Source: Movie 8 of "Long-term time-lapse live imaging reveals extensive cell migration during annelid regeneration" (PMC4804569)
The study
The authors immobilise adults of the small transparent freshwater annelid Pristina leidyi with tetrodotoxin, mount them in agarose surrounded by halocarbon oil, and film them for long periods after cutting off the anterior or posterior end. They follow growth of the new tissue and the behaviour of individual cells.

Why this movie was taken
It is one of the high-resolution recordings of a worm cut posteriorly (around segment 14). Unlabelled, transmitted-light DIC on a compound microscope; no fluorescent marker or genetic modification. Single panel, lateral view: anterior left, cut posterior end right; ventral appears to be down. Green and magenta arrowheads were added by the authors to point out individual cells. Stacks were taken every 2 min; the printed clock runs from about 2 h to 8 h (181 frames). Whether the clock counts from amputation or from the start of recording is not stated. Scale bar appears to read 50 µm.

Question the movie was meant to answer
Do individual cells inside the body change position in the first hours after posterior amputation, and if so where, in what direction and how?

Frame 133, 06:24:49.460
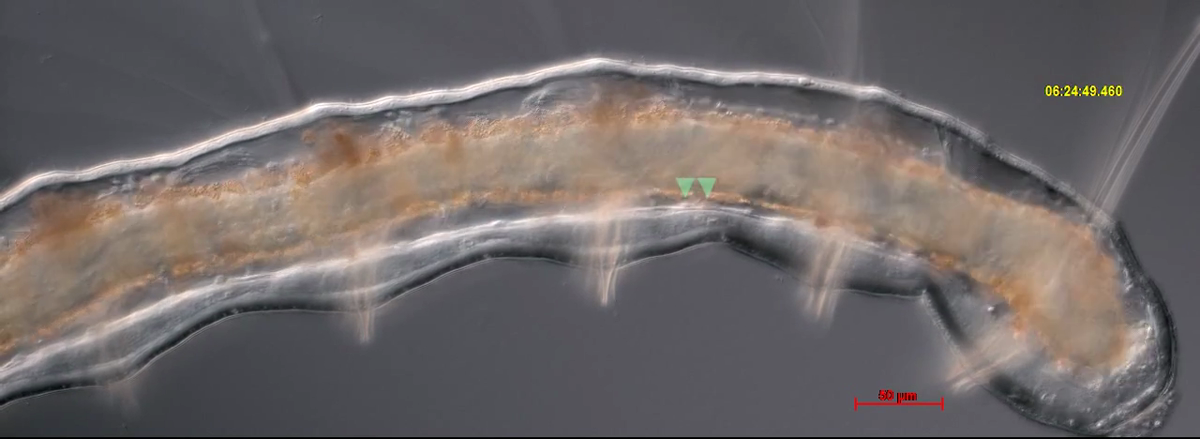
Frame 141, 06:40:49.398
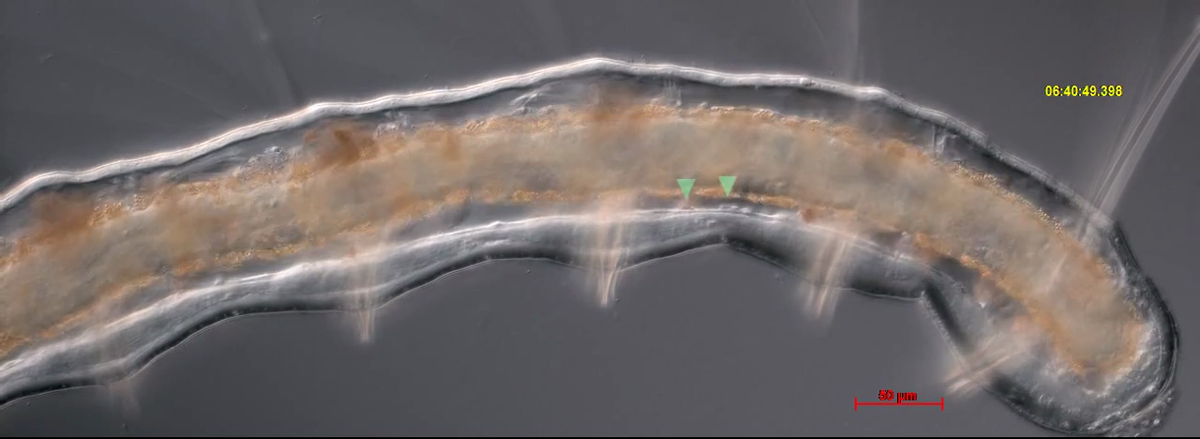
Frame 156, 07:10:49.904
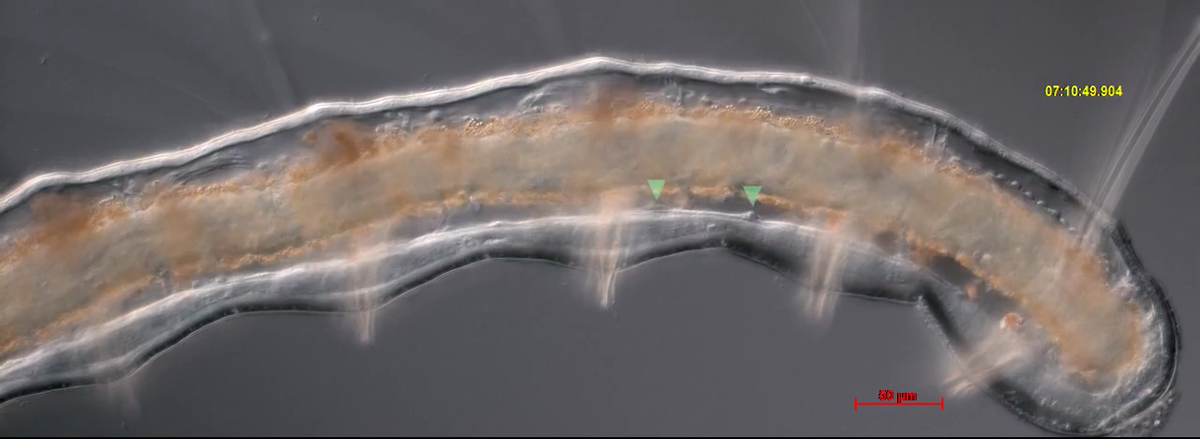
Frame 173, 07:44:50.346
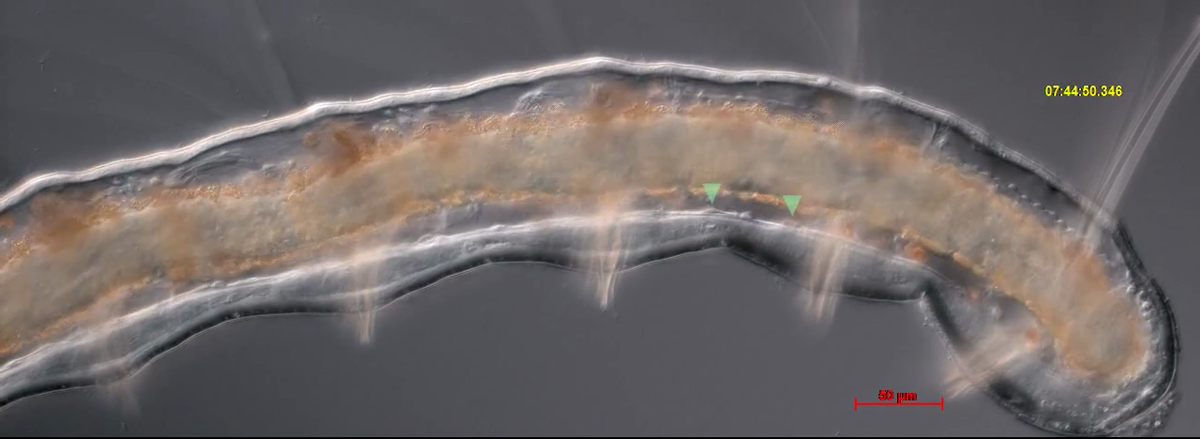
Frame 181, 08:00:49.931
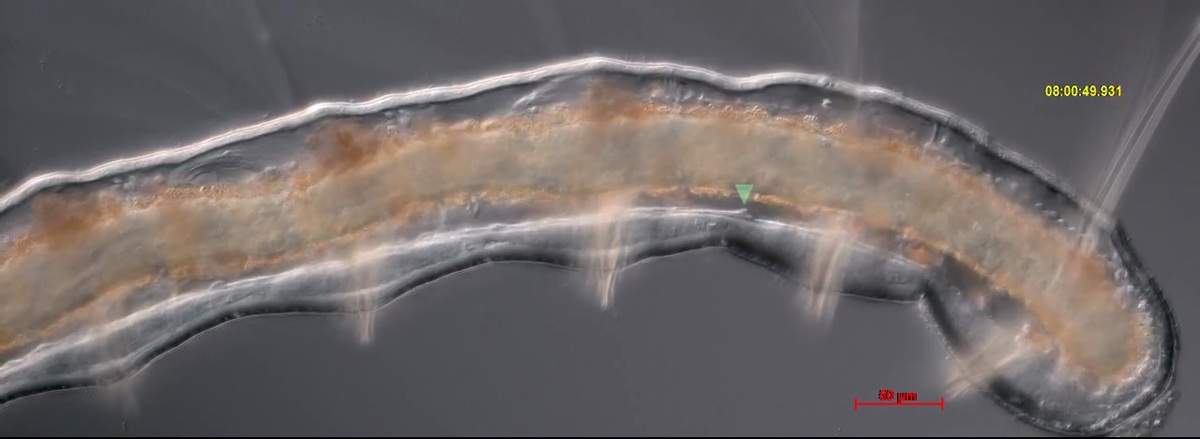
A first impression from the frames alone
A late switch to fast runners that leave one after another from the same part of the cord. Seen: early marked cells move at about 0.4-0.65 µm/min in both directions. From 07:08, cells marked one after another in a similar region, just behind a chaetal bundle, run toward the cut in bouts of about 4-6 µm/min, drawn out thin along the cord. The change looks more like a new release of motile cells than a gradual speeding-up of the same ones. Known: oligochaete neoblasts sit on septa beside the nerve cord. Inference: a local pool may be released in sequence, or a wound signal may reach this segment after a delay. Marker selection by the authors could bias the trend.

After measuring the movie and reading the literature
Fast cell runs along cord: mostly already shown
Three marked cells really do hurry along one worm's nerve cord toward the cut about 7-8 hours after amputation, but the paper's own figure prints the first of them, and fast and slow runs also occur at other times and places in a tracked cut worm, so a new late release of cells is not shown.

After its tail is cut off, Pristina sends spindle-shaped 'sliders', thought to be neoblasts, along the top of the ventral nerve cord. The first reader saw slow cells until about seven hours, then fast cells leaving one after another from one place, and proposed a new release.

First, what could not be tested or went against me. All cells in the z-stacks of several worms cannot be tracked here, and nothing labels the cells. In this movie I found no unmarked fast slider before five hours, though the method catches run 1 only in part. Another track movie has a quiet middle phase too.

The runs are real: 3 of 3 cells first marked from frame 155 on. Their fast parts average 3.9, 2.6 and 4.2 µm/min; whole marked stretches 3.1, 1.6 and 3.5. Only 6 of 31 two-minute steps reach 4. Four slower or parked tracks before frame 150 never pass 1.07 over eight minutes. Drift is a few pixels.

The switch is less clean. An arrowheaded cell that was parked for about 28 minutes moved at about 2 µm/min from frame 143, and a slow cell crawled on at 0.56 through the fast period. The common start is where cells emerge from behind chaetae and near a septum; the first runner was marked farther forward. No departure was seen.

Movie 7 shows a posterior amputee, not shown to be the same worm (5 of 40 points match). There, 4 of 11 slider tracks starting before 2.4 hours are fast toward the wound, 0 of 8 between 2.4 and 10 hours, and 4 of 13 later, from starts spread over about 460 µm. Fast movement is therefore neither only late nor from one place in that worm, but a late phase remains possible (about 20%), and the paper itself puts most directional movement at 10-20 hours. The one uncut track movie has no such runs.

The paper already prints run 1 beside the slow and a stationary cell in Figure 7D, saying they move at different speeds. Figures 4L, 5, 6 and 7B give the speed range and wound-ward bias. The nearest other work, Enchytraeus neoblasts leaving septa, is in fixed tissue.

What is left is a local cluster of fast runs in one worm, 3 of 3 halting beside a parked cell. That is seen; its cause is untested.

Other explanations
1. Late phase of faster migration, for instance a delayed wound signal (about 20%). For: no 8-min window above 1.07 µm/min in the slow tracks before frame 150; Movie 7's mid-period lull (0 of 8) and return of fast tracks after 10 h; the paper's 10-20 h statement. Against: 4 of 11 early tracks in Movie 7 are already fast, three of them starting at x = 6-108 µm, far from the cut; a slow cell persists through the fast period; no fast track in Movie 7 at 7-8 h.
2. Sequential release from a local septal pool (about 10%). For: three runs in 52 min appear near a septum-like strand; neoblasts sit on septa by the cord in Enchytraeus. Against: run 1 was marked 38-50 px farther forward, origins are hidden by chaetae, Movie 7 starts are spread. No cell was seen leaving a site.
3. Arrowhead or focal-plane selection: likely contributor, not exclusive. The cord plot shows runs 2-3 but only part of run 1, so its negative before 5 h is weak.
4. Floating coelomocytes: rejected for the three runs (flat bodies on the cord), but they explain fast streaks at frames 1-8, 40-43 and 83-90.
5. Drift: rejected.

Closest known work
Nearest: PMC4804569 (opened, source): same worm and minutes, run 1 printed, wide speeds and wound-ward bias reported. Left over: runs 2 and 3 as a cluster and their common halt.
PMC3353931 (opened passages): Enchytraeus japonensis neoblasts on septa near the cut divide and migrate together, leaving the site vacant. Same idea of a local source; fixed tissue, no speeds.
PMC5911572 (opened passages): Capitella, migration inferred from EdU and vasa in fixed tissue; no individual runs.
PMC11014941 (opened passages): Pristina single-cell atlas; passages returned say nothing of slider behaviour.
PMC8667080, PMC3464666: abstract only. Five searches returned no other live tracking of such cells.

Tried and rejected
Drift and repeated frames: no. Unmarked early fast sliders: 0 found; the fast streaks were coelomocyte-like objects. Division where one arrowhead becomes two at frame 128: no rounding or cleavage seen. Same worm in Movies 7 and 8: not established, best shift 5 of 40 matches, median 1. My first draft counted four bouts ending at one spot and 2.6 µm/min for the earlier bout; arrowheads merge at frame 149-150, so I withdrew both. Uncut Movie 6 digitised: 43 new slider dots, final tracks 7-27 µm wide, nothing like a 35-68 µm run; every second frame, one worm, sparse. Movie 7 linking was automatic from newly drawn dots, so overlaps are lost, some tracks may be fragments, and 32 is approximate.

